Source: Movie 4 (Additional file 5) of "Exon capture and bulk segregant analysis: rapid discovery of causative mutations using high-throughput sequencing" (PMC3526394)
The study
The authors combine exon capture sequencing with bulk segregant analysis to find the genes mutated in two recessive Xenopus tropicalis mutants that develop edema, ruby and grinch, and then test candidate genes in embryos.

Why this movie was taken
It is part of a test of the candidate gene ccdc40 in grinch. A grinch mutant had one cell injected at the two-cell stage with wild-type ccdc40 mRNA (up to 500 pg) plus GFP mRNA as tracer; in this animal the right side was injected. The embryo lies dorsal side up, anterior to the right, in a wedge cut in agarose, so its right side should be toward the bottom of the frame. Red 5 µm polystyrene beads were applied dorsally to reveal fluid movement over the skin. Single colour view; the inset at lower left, shown in cyan, is most likely the GFP tracer image. Frame interval and scale are not stated.

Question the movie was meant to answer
How do the beads move over the epidermis, and is their movement the same or different on the injected and uninjected sides?

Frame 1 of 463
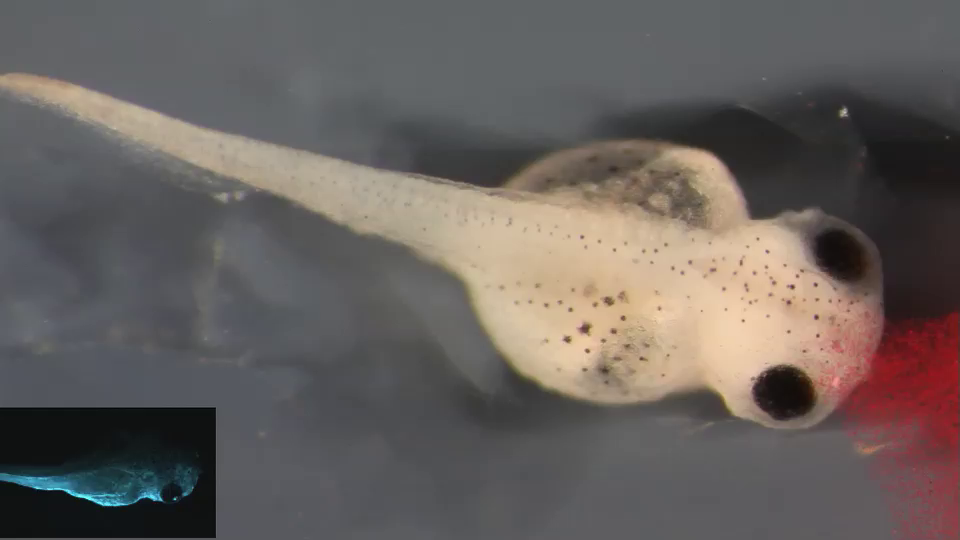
The tadpole's skin is a ciliary pump. Multiciliated cells are scattered among the mucus-secreting and other epidermal cells, and in normal *Xenopus* embryos their polarized beating drives water over the surface, broadly from head to tail. Each beat needs axonemal dyneins placed at regular intervals along the microtubule doublets. In other work, Ccdc40 with Ccdc39 forms the ruler that positions inner dynein arms and the nexin-dynein regulatory complex, so cilia lacking it can still form but beat stiffly or poorly. The same defect in the ciliated nephrostomes of the pronephros could impair fluid clearance and contribute to grinch edema. The trunk here bulges widely on both flanks, consistent with edema, although the yolky gut adds to its width.

This animal carries its own control: wild-type ccdc40 mRNA went to the right half, and the inset tracer is strongest along that side, leaving the left largely mutant. If Ccdc40 loss is the cause, beads should stream over the right skin and stall on the left.

At this point most beads lie in front of the snout, with some already over the skin between the eyes, more toward the right. That bias could reflect restored flow or simply where they were applied; one frame cannot show beating or transport.

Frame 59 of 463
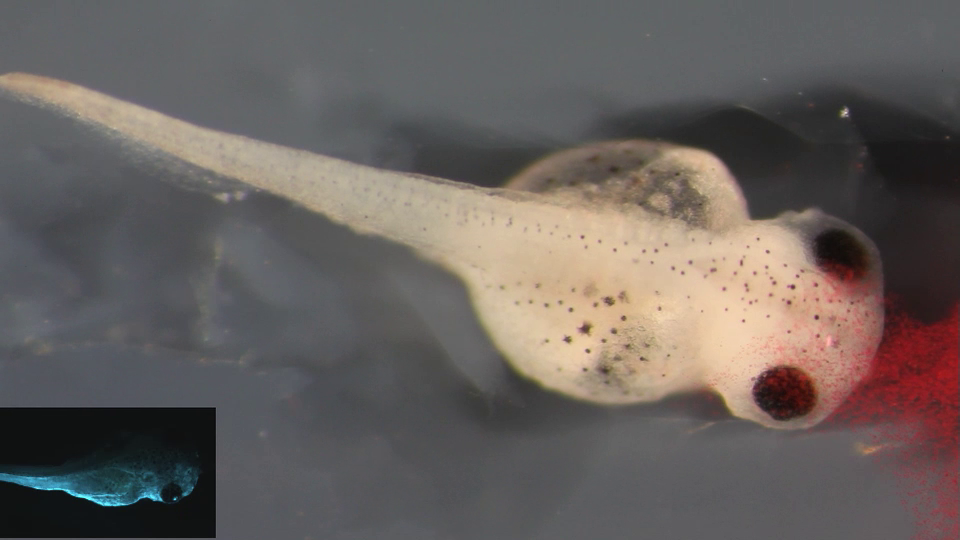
The right-side epidermis is now probably driving water tailward, as expected if injected ccdc40 restores ciliary beating there. Beads first spread back along the inner edge of the right eye, then across the skin over the eye, and by now a thin stream has passed behind it to the junction of head and trunk. The steady head-to-tail advance, with the body still, fits the polarized pumping of multiciliated cells better than simple settling, which should not favor one direction.

The left side is not bead-free. Beads cross the front of the head more slowly and gather at the inner edge of the left eye late in the interval, but few pass behind it. This sideways spread without clear tailward transport could be passive drift, water displaced by the right-side flow, or weak residual or patchily rescued beating. The dark eyes also make beads easier to see. The asymmetry supports local rescue, but uneven bead supply remains a partial alternative.

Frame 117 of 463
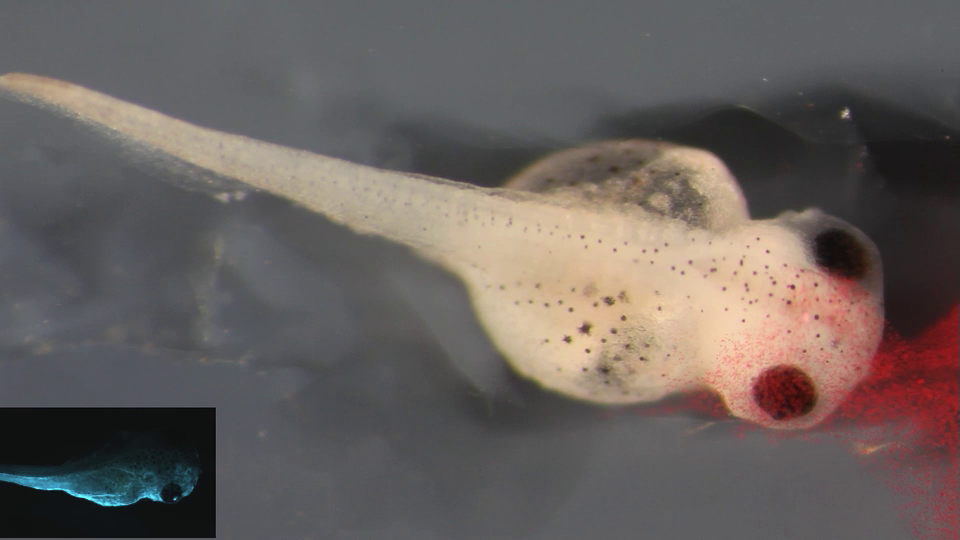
The right epidermis keeps pumping, and its flow now draws on the bead supply in front of the head. Beads cover the right eye almost completely, the stream behind it has thickened and widened, and more have collected in the groove between head and right flank. The bead cloud ahead of the snout has meanwhile pulled away from the left and narrowed toward the right side of the head, as expected if rescued multiciliated cells carry water tailward and replacement water is drawn in from the front.

The left skin still shows no comparable tailward stream, but beads are drifting sideways toward it between the eyes. A bright aggregate that started in front of the right eye has moved back and across the head and now sits at about the midline, with finer beads following the same slant. Water pushed outward at the edge of the right-side current could carry them, or beating on the medial skin; entrainment toward the right could not. Beads over the inner edge of the left eye have thinned without passing behind it. Because flow itself biases bead supply, scarcity on the left alone does not prove immotile cilia.

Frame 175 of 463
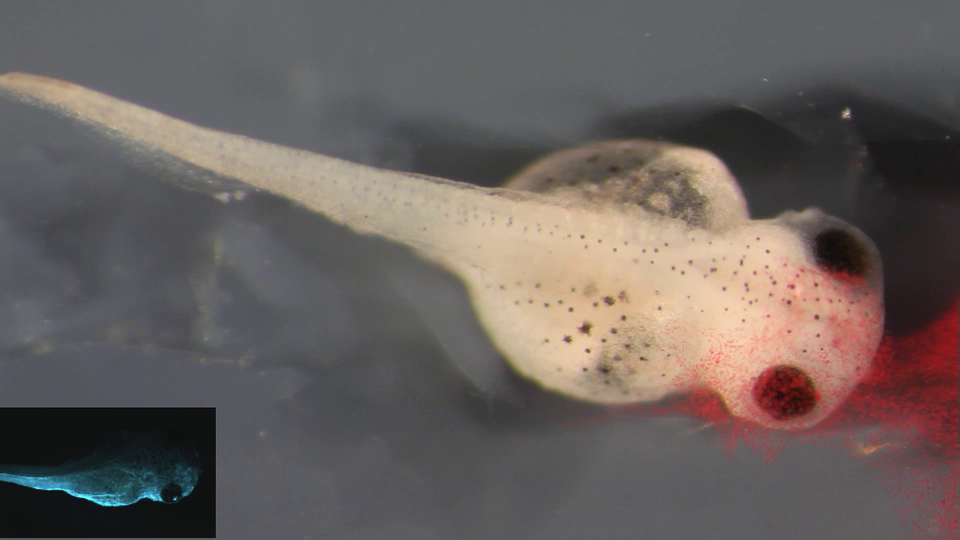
The right epidermis keeps driving water tailward, and the flow now reaches from the head onto the front of the trunk. Beads behind the right eye form a broader, denser field whose leading edge has crossed onto the right shoulder. More beads have packed into the groove between head and flank, and a thin band extends back along the flank. The advance is gradual, probably because multiciliated cells drive only a thin layer of water and the swollen flank diverts some of it into the groove. Beads spreading sideways beyond the right eye more likely reflect spillover or settling than directed transport.

The left skin is receiving beads from across the midline: the bright aggregate has passed onto the left half of the head, and beads again gather at the inner edge of the left eye after thinning there earlier. They collect without streaming past it. Because beads now reach the left eye and linger, scarce supply alone explains the asymmetry less well, and weak or absent effective ciliary beating there becomes more likely. Cilia themselves are not resolved.

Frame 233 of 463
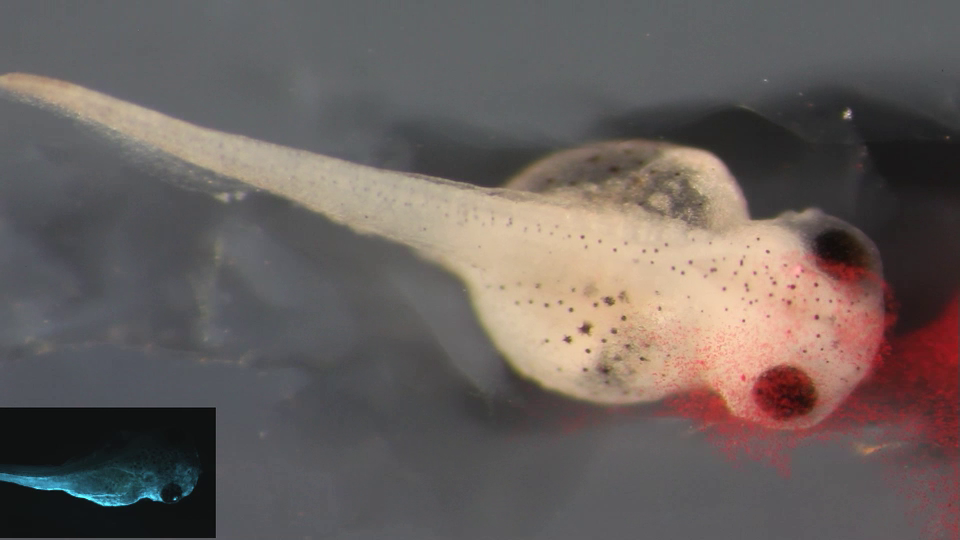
The right epidermis keeps moving beads tailward, now farther onto the shoulder and toward the pigmented flank. The field behind the right eye has grown denser and broader, and the stream along the flank edge reaches slightly farther back. A compact bead clump crosses the right eye from its front edge and emerges behind it, covering a little over one eye diameter in the interval; such one-way passage supports directed surface flow rather than settling. The overall front advances more slowly, probably because the current spreads over the swollen trunk.

The left skin gets more beads but does not pass them on. The bright aggregate that crossed the head has arrived at the inner rear edge of the left eye, and its sideways advance slows there; it gains much less tailward distance than the right-side clump. The band over the inner part of that eye has thickened, clumps line the snout margin toward the midline, and the skin behind the eye remains almost clear. This further weakens uneven supply as the explanation and favors poor ciliary transport on the mutant side. The snout clumps may be caught in mucus or in slow water where flow divides.

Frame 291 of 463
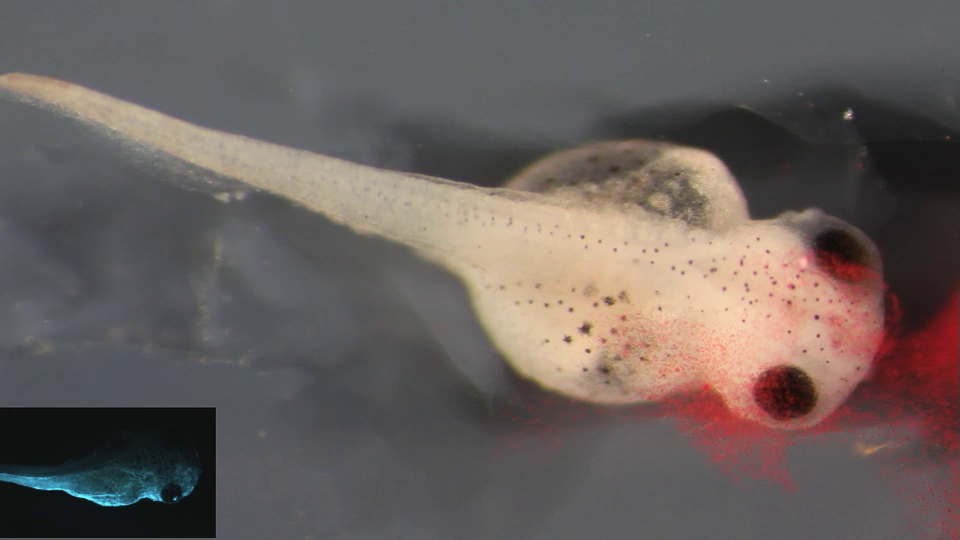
The right epidermis is now clearing beads from the head as well as carrying them onto the trunk, which shows transport rather than sticking. The right eye clears from its front edge backward as the incoming supply thins, while the field on the shoulder reaches the pigmented flank. One compact clump behind that eye moves steadily tailward into the head-flank groove, tracing directed flow that fits rescued multiciliated cells. Beads still crowd the groove and the water beside it, probably because flow there is slower or recirculates.

The left skin offers a direct comparison: a bright clump at the inner rear edge of the left eye barely shifts, and not tailward. Beads over that eye persist, and the skin behind it stays nearly clear. Since beads are present there but not removed, weak or ineffective ciliary transport explains the asymmetry better than uneven supply. Aggregates at the snout persist as ragged strands, probably held in mucus. Ciliary beating itself remains unresolved.

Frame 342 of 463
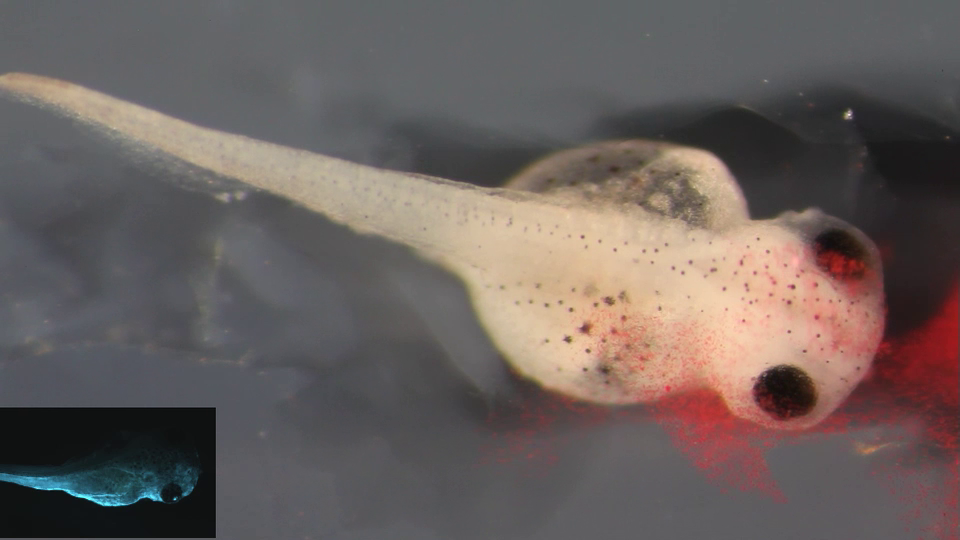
The right epidermis is still transporting beads as its supply declines. The right eye, once almost covered, is now largely clear, while beads reach farther among the pigment cells of the flank. The compact clump travels along the head-flank groove to the front of the flank. Such sustained one-way movement fits polarized ciliary beating restored by ccdc40, although cilia are not resolved. The fan beside the groove lengthens a little, and a second, sparser plume is growing beside the rear of the flank, so the current sheds some water outward.

A brief disturbance, centered near frame 317, tests both sides. Left-side beads and the bright aggregate swing tailward together by about a quarter of an eye diameter, then come partly back; the snout strands vanish with the swing and partly return. The right-side clump only pauses and then resumes its tailward course. So the left beads are loose, moved by passing water, while a steady drive persists on the right. The swing may also have helped clear the right eye. On the left, beads over the inner part of the eye become more clumped, and only a sparse scatter has reached the skin behind.

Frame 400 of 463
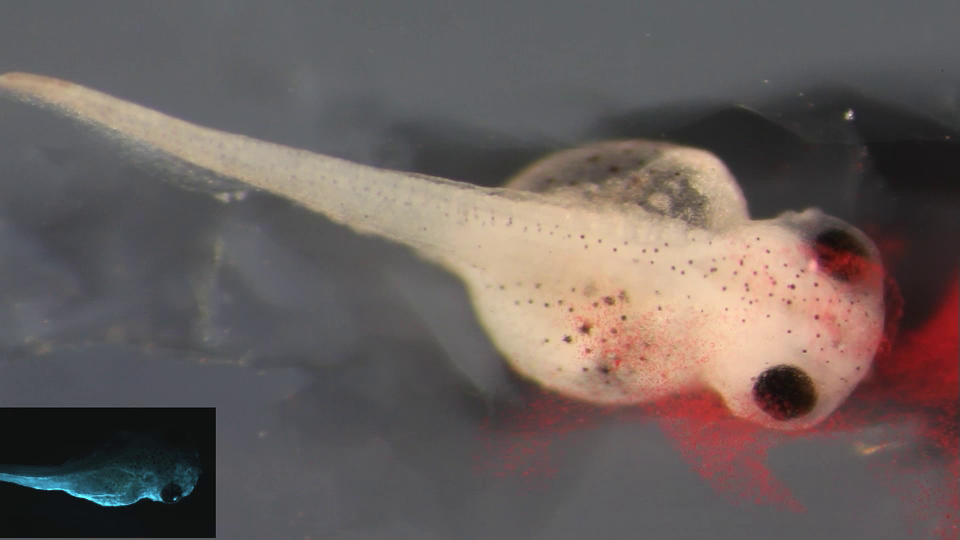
The right epidermis keeps transporting beads, but it is running short of them: the last beads over that eye have nearly gone and the skin between it and the midline is cleaner. The compact clump leaves the groove and moves up among the flank pigment cells, covering nearly one eye diameter. It travels at least as fast here as behind the eye, so the pump is not obviously weaker over the swollen trunk, even though many beads linger there. The fan beside the groove slowly lengthens outward, its tip bending forward, and the rear plume grows; the fan water probably recirculates once it leaves the ciliated surface.

On the left, beads over the eye spread into a smear toward its front edge, and the bright aggregate behind it creeps forward by about a third of an eye diameter, opposite to normal ciliary flow. A ragged arc of beads also builds along the left snout margin. This suggests passive drift, perhaps pulled by the right-side current, over skin with little effective beating.

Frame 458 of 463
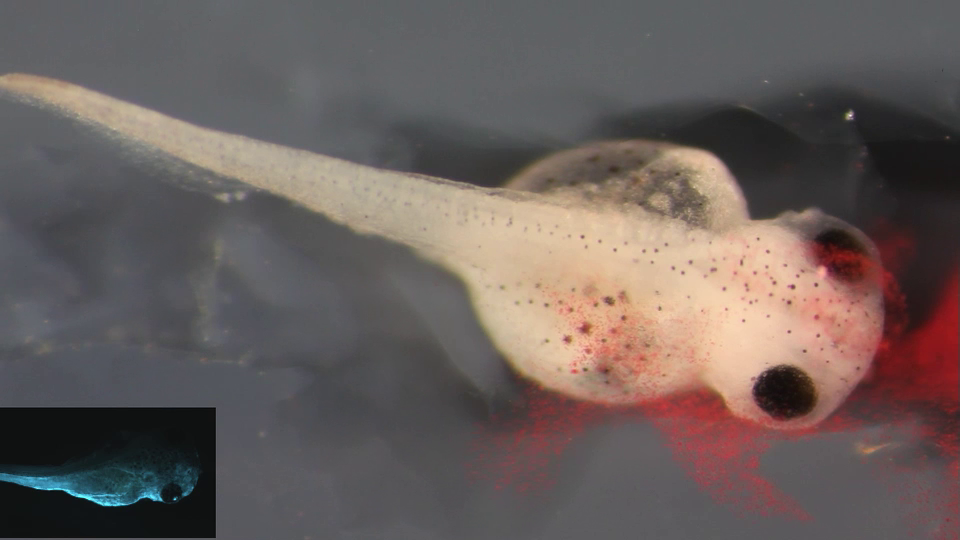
The right epidermis is finishing its clearance of the head while still pumping on the trunk: its eye is almost bead-free, the shoulder behind it has thinned, and the compact clump passes the darkest flank pigment to the rear edge of the bead field, gaining about 0.7 eye diameter. Following one clump from the snout, over the eye and along the flank is the most direct sign of tailward pumping, probably by ccdc40-rescued multiciliated cells. The fan beside the groove lengthens only slightly, while the plume behind it thickens, so water leaves the skin at two places.

The left side keeps its beads. Those over the eye persist, the bright aggregate at its inner edge creeps slightly forward, and the arc at the snout margin grows denser, as expected where cilia sweep poorly. A sparse scatter remains behind the eye toward the midline; drift or patchy residual beating could have carried it there.

Overall, the asymmetry supports local rescue and ccdc40 as the grinch gene, although the movie shows transport, not ciliary beating, and bead supply was uneven.

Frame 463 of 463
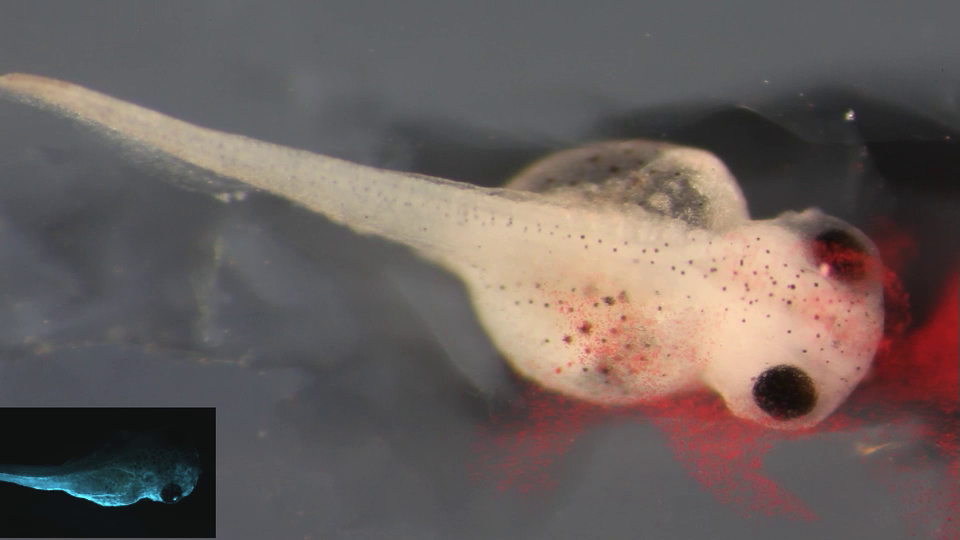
The right epidermis is still pumping in these last few frames, now at the rear of the bead field on the flank. The compact clump moves tailward by about a quarter of an eye diameter, several times its earlier average pace, and a few beads beside it shift the same way into clear skin. So flow there has not stopped, and the beads still crowded among the pigment cells are more likely in slower water or stuck to mucus than on skin that cannot pump. Why the clump speeds up is unclear; it may have come free or met a stronger patch of cilia.

Elsewhere the pattern holds: the right eye stays almost bare, and the left eye, the bright aggregate at its inner edge and the snout arc keep their beads. This is what the earlier history should leave, with right head skin swept clear, probably by multiciliated cells with restored ccdc40, and left head skin carrying beads that its cilia apparently cannot move.

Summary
Multiciliated cells in *Xenopus* skin normally beat in a shared direction, moving water and mucus broadly from head to tail. In other work, Ccdc40 and Ccdc39 form the ruler that anchors inner dynein arms and regulatory complexes; without it cilia beat stiffly and ineffectively [PMC11274998]. This grinch mutant received ccdc40 mRNA on its right side.

At frame 1, most beads lie ahead of the snout. By frame 59, a thin stream has passed behind the right eye; by 117, beads cover that eye. Between 175 and 291, they cross the shoulder and reach the flank as the eye begins to clear. One compact clump records the whole route: it crosses the right eye between about frames 170 and 220, passes the groove, and is still moving tailward at the rear of the bead field on the flank at 463. Beads also leave sideways beside the groove and farther back.

The left half receives beads by sideways drift. A bright aggregate slants from in front of the right eye to the midline (frame 117) and the inner rear edge of the left eye (233), then creeps forward. Beads linger there, with only a sparse scatter behind. The contrast fits local rescue of ciliary pumping, although cilia are not resolved.

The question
Bead movement differs between the sides. On the injected right, beads travel tailward over the eye and shoulder to the flank, and the head clears behind them. On the left, beads arrive, gather at the eye and snout, and show little sustained tailward movement even when numerous (frames 233–463). When a brief disturbance shifts both sides near frame 317, left beads swing back while the right clump resumes its course.

Companion movies strengthen this: wild-type skin carries beads onto the flank, beads stay ahead of the snout in an uninjected grinch mutant, and in a mutant injected on the left, beads stream tailward along the left. Wild-type bead supply is also uneven, so supply alone can bias a single animal. Frame interval and scale are unknown, beating is not visible, and none of these movies is a GFP-only control. The result supports ccdc40 as the grinch gene without proving it alone.

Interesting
1. The right-side current sheds water laterally. A fan beside the head-flank groove lengthens and its tip bends forward, while a second plume grows farther back (from about frame 200). The swollen trunk probably diverts flow, although the agarose wedge could do so too. Confidence: moderate. Test: track beads in three dimensions around edematous and normal embryos in open water.

2. Left-side beads are not still: they drift in from the right until about frame 233, and the bright aggregate then creeps forward while an arc builds at the snout. Rescued skin may push water across the midline and draw return flow over mutant skin, but weak, misdirected beating is possible. Confidence: low. Test: high-speed cilia imaging, compared with uninjected mutants.

3. Both flanks still bulge while right-skin transport appears restored. Epidermal pumping alone may not relieve edema; in other work, loss of a ciliary gene affecting both skin and nephrostomes often brought pericardial edema, possibly through the kidney [PMC6168554]. Confidence: low, because yolky gut adds width. Test: target ccdc40 separately to skin or pronephros, then measure edema and nephrostome beating.

